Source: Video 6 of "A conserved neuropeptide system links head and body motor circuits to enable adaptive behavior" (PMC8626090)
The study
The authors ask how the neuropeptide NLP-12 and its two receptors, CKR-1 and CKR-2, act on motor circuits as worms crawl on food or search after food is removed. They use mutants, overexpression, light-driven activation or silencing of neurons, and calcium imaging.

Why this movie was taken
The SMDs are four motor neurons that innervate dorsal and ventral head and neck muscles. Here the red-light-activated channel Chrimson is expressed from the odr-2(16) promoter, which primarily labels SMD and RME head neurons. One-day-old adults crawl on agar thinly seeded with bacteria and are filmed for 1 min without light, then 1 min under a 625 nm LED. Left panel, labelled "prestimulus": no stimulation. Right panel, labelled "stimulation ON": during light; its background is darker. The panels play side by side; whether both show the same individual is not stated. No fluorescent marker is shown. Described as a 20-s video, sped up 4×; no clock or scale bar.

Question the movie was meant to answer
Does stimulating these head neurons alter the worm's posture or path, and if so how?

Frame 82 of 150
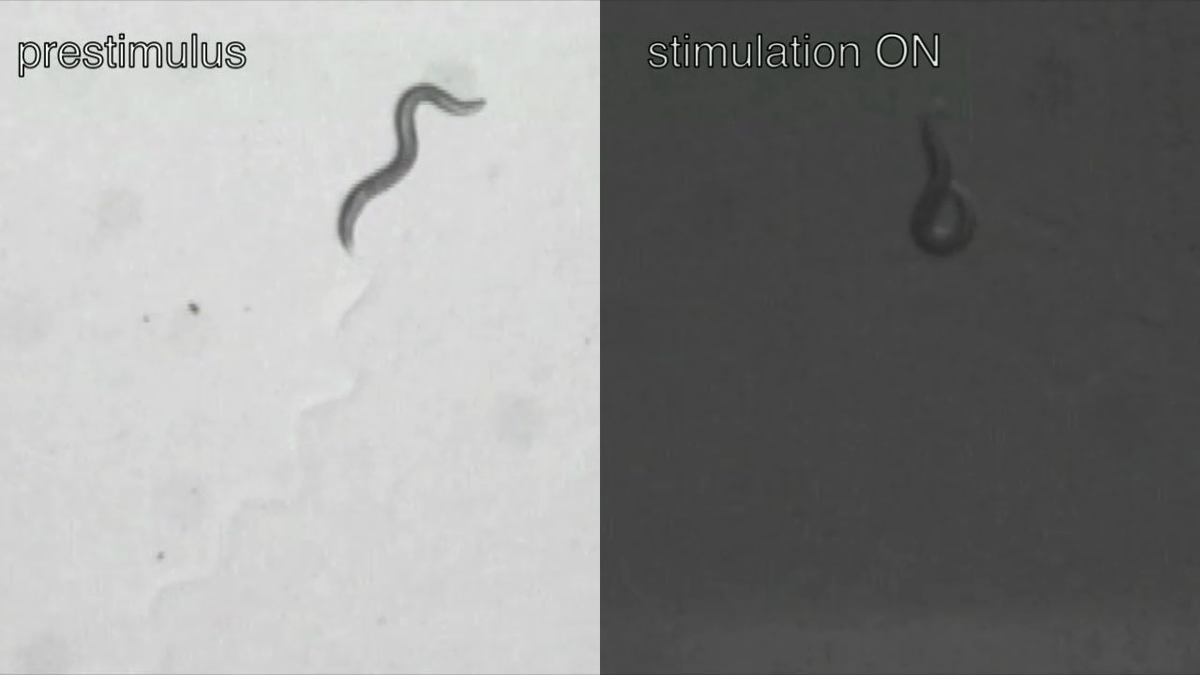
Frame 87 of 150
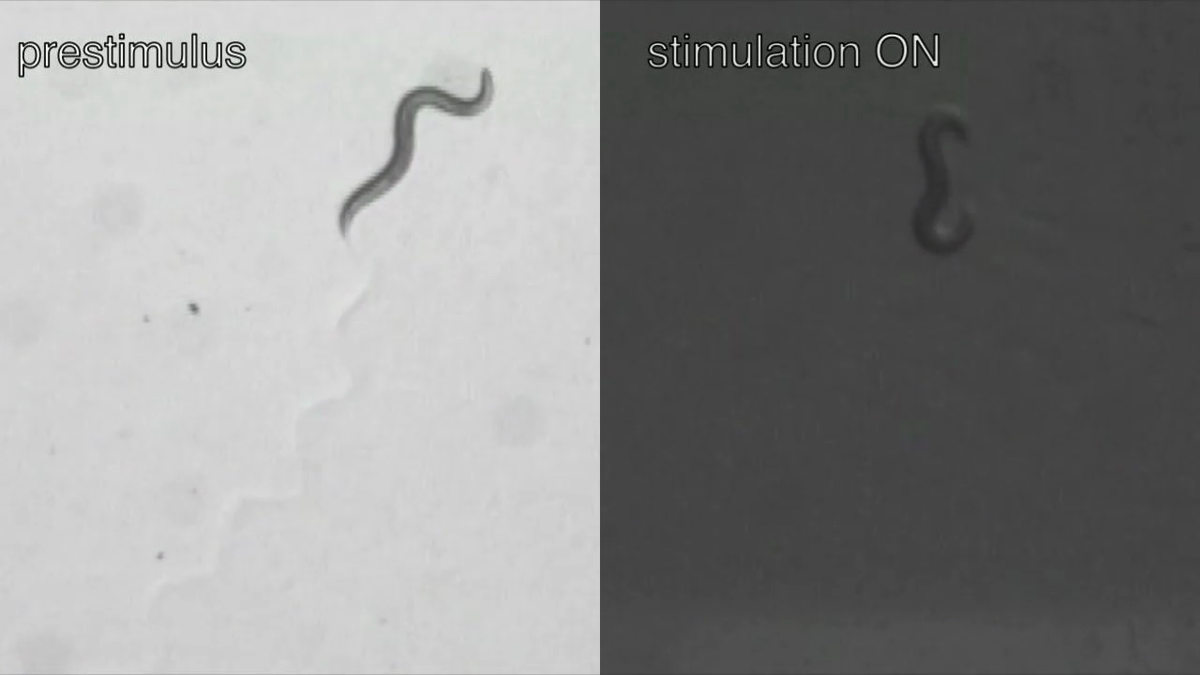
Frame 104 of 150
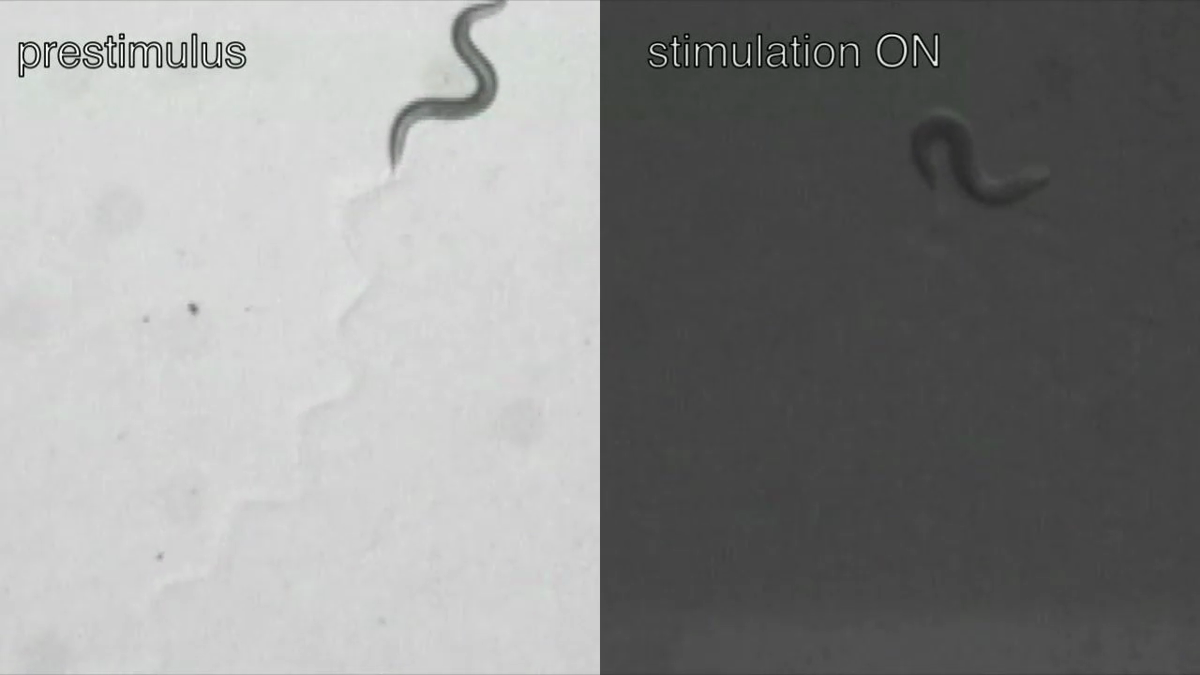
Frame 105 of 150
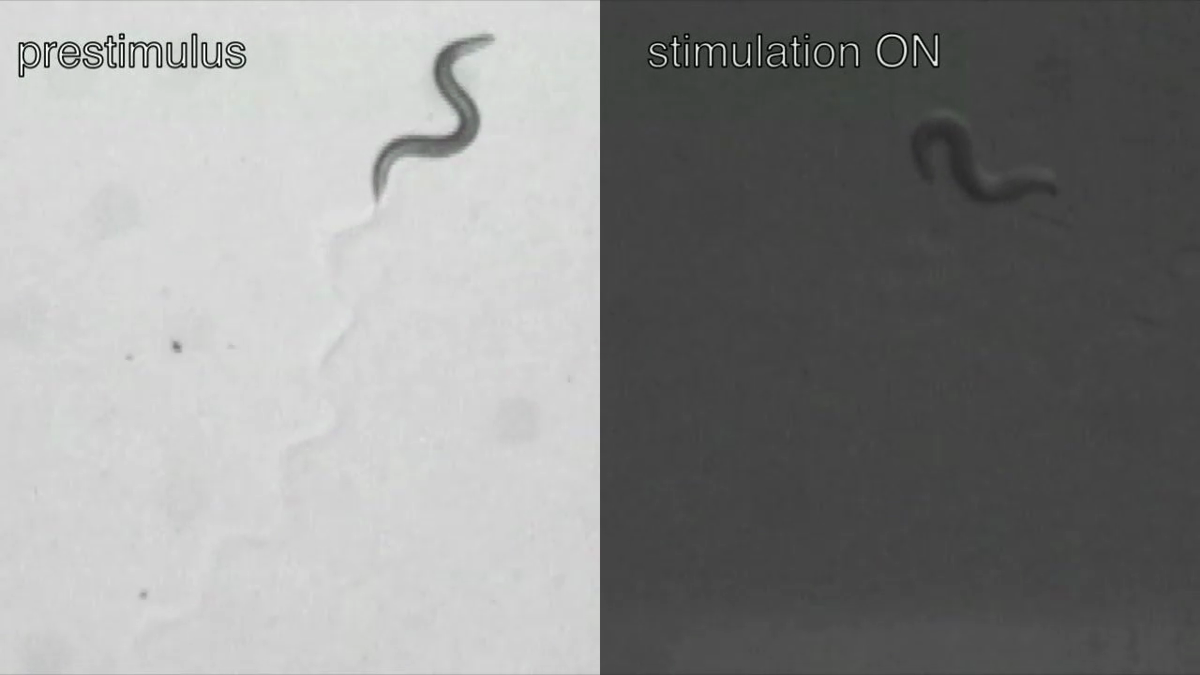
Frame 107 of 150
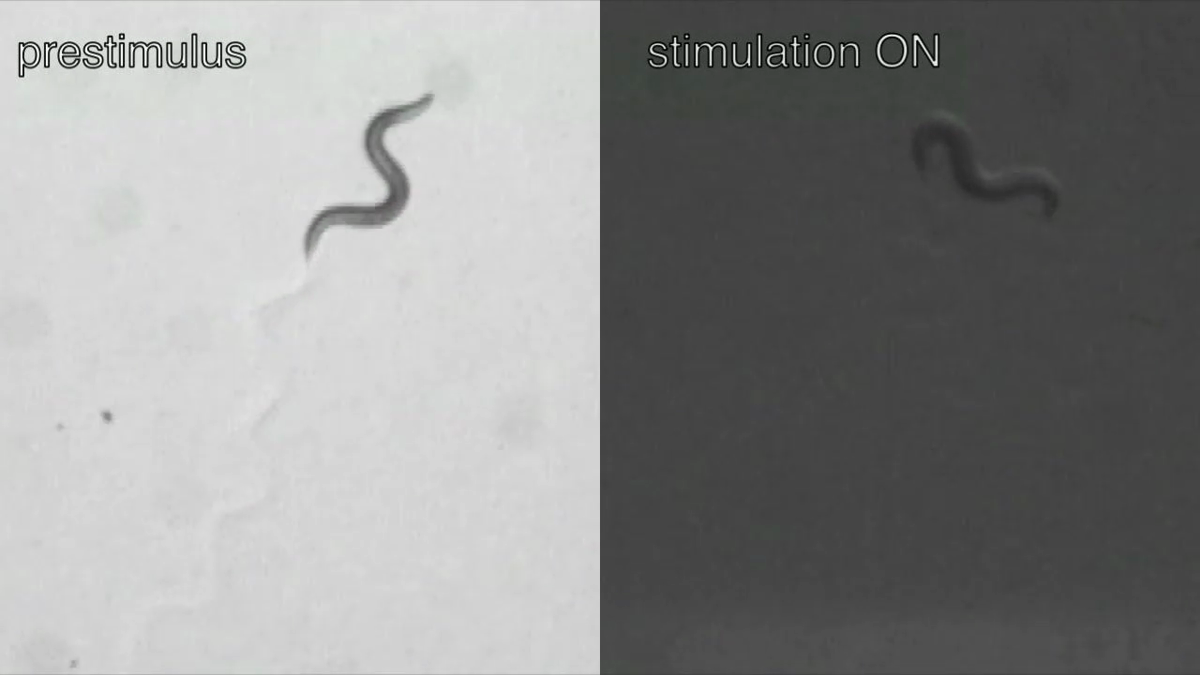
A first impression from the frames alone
The head rhythm under light may be regular and faster than without light: bends deepen without a longer cycle. Seen in the sampled frames: the stimulated worm's nose starts a new coil-side bend at about frames 83-86, 105-107, 125-128 and 146-150, so successive starts are about 20-22 frames apart, although one of these bends becomes a full coil and another does not. The unlit worm starts bends to one side at about frames 30-34, 60-64, 99-103 and 138-141, usually 30 or more frames apart, apart from one short extra cycle near frames 109-117. This challenges the notes' idea that Chrimson mainly prolongs bends. After the first coil, the cycle length looks nearly fixed while depth and share of time on each side vary. Inference: tonic SMD/RME drive could raise the gain and rate of head curling while another element, such as an RMD-linked oscillator or body-bend feedback, sets when sides switch. Only about three intervals are available and onset is uncertain by a few frames.

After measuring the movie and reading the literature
Brisker head rhythm under light is probably ordinary
In one lit worm, 3 of 4 same-side head-bend cycles lasted about 19-23 frames, but the fourth lasted 51, the difference from the one unlit worm is not statistically clear, and two unstimulated wild-type worms in other movies have equally fast, regular rhythms.

The tests that would decide this could not be run: no no-retinal movie, no second lit worm, no RMD silencing, no confirmed before-and-after of one individual. The statistical test that could be run came out weak: lit against unlit intervals give p = 0.17, and unlit intervals would look this even 9% of the time.

What is seen is one lit worm and one unlit worm. In the lit worm, 3 of 4 right-bend cycles take 21.9, 19.4 and 23.2 frames, as the first reader noted. The fourth, just before the chosen window, takes 50.9. With it the lit mean is 28.9 frames, against about 28 in the unlit worm. Left-bend cycles in the window run from 19.7 to 25.4, so evenness depends partly on which side is counted. The long bend belongs to a reversal, a near stall and a coil, and leaving it out is defensible, but cycle length under light is not fixed.

Bends do not simply deepen. In the window 3 of 3 tracked right bends are deeper than any unlit one, while 2 of 2 left bends are shallower than 4 of 5 unlit ones.

An ordinary reading is available. In these two worms the lit one moves 1.55 to 1.8 times faster along its path and its head beats about 1.5 times faster. Two of two trackable wild types, with no stimulation, cycle every 18 and 21 frames with about 7-11% variation. The unlit worm is the slow, uneven one. The one trackable SMD ckr-1 overexpressor is irregular, though its coiled frames are missing.

Evidence against my reading: late in the unlit sequence a cycle shortens to 24.9 frames while speed hardly changes (0.018 against 0.017 body lengths per frame). I did not measure speed in the wild-type movies or correlate speed and rate cycle by cycle. Speed coupling is thus my best account at about 55%, not a demonstrated cause.

The paper plots reorientations and a modest amplitude rise under light, not timing. The nearest paper I opened, Kaplan et al. (PMC7014571), already ties the propagated-bend cycle to locomotor control and finds its frequency unaffected by SMD inhibition. PMC4854516 covers SMD/RME control of depth. What is left as new, whether SMD/RME excitation changes the period, stays open here. The separate RMD clock is untested.

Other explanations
1) Sampling or window choice is the whole account (about 17%). For: p = 0.17; P = 0.09 for the tightness; the 51-frame cycle is left out; unlit slow cycles are only 4 of 8. Against: lit and unlit speed also differ.
2) Chrimson raises crawling speed and the head follows (about 15%). For: higher speed after the coil. Against: near stall at about 40-48; needs the same worm before/after and a no-retinal movie, neither available.
3) First reader's mechanism, SMD/RME drive raising rate and gain with a separate RMD-linked clock (about 7%). For: 3 of 3 right bends deeper; three similar right intervals. Against: 51-frame cycle, left bends shallower, left intervals 19.7-25.4, same rhythm without stimulation. Needed tests (RMD silencing, light-intensity series) cannot be run here.
4) Playback or splice artefact (about 3%). A check shows no repeated frames, but compression noise limits that check, and equal playback rates of the two panels cannot be proved.

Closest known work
PMC7014571 (Kaplan 2020, opened), nearest: SMD activity follows propagated head bends, SMD inhibition does not affect propagated-bend frequency, and slowing or speeding locomotion through RIB inhibition or activation slows or speeds the bend cycle. Same: head-bend timing goes with locomotion, not SMD activity alone. Differs: inhibits rather than excites SMD. Left as new: only the effect of SMD/RME excitation on period, which this movie cannot settle.
PMC4854516 (opened): SMD/RME control head-bend amplitude; passages read concern depth, not period.
PMC8560089 (abstract only): relaxation-oscillator model; perturbs head muscle, not SMD.
PMC8626090 (source, opened): amplitude and reorientations.

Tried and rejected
Tracking of the lit worm after frame 83 first followed the tail; re-seeded and redone. First run on the other movies returned nothing; redone. Tracking through coils failed, so those onsets are by eye. Videos 1 and 3 gave no usable rhythm. Seconds are not claimed: the caption and 150 frames allow more than one frame interval. My earlier draft gave 75% to speed coupling; lowered because the late unlit cycles shorten without a clear speed rise.

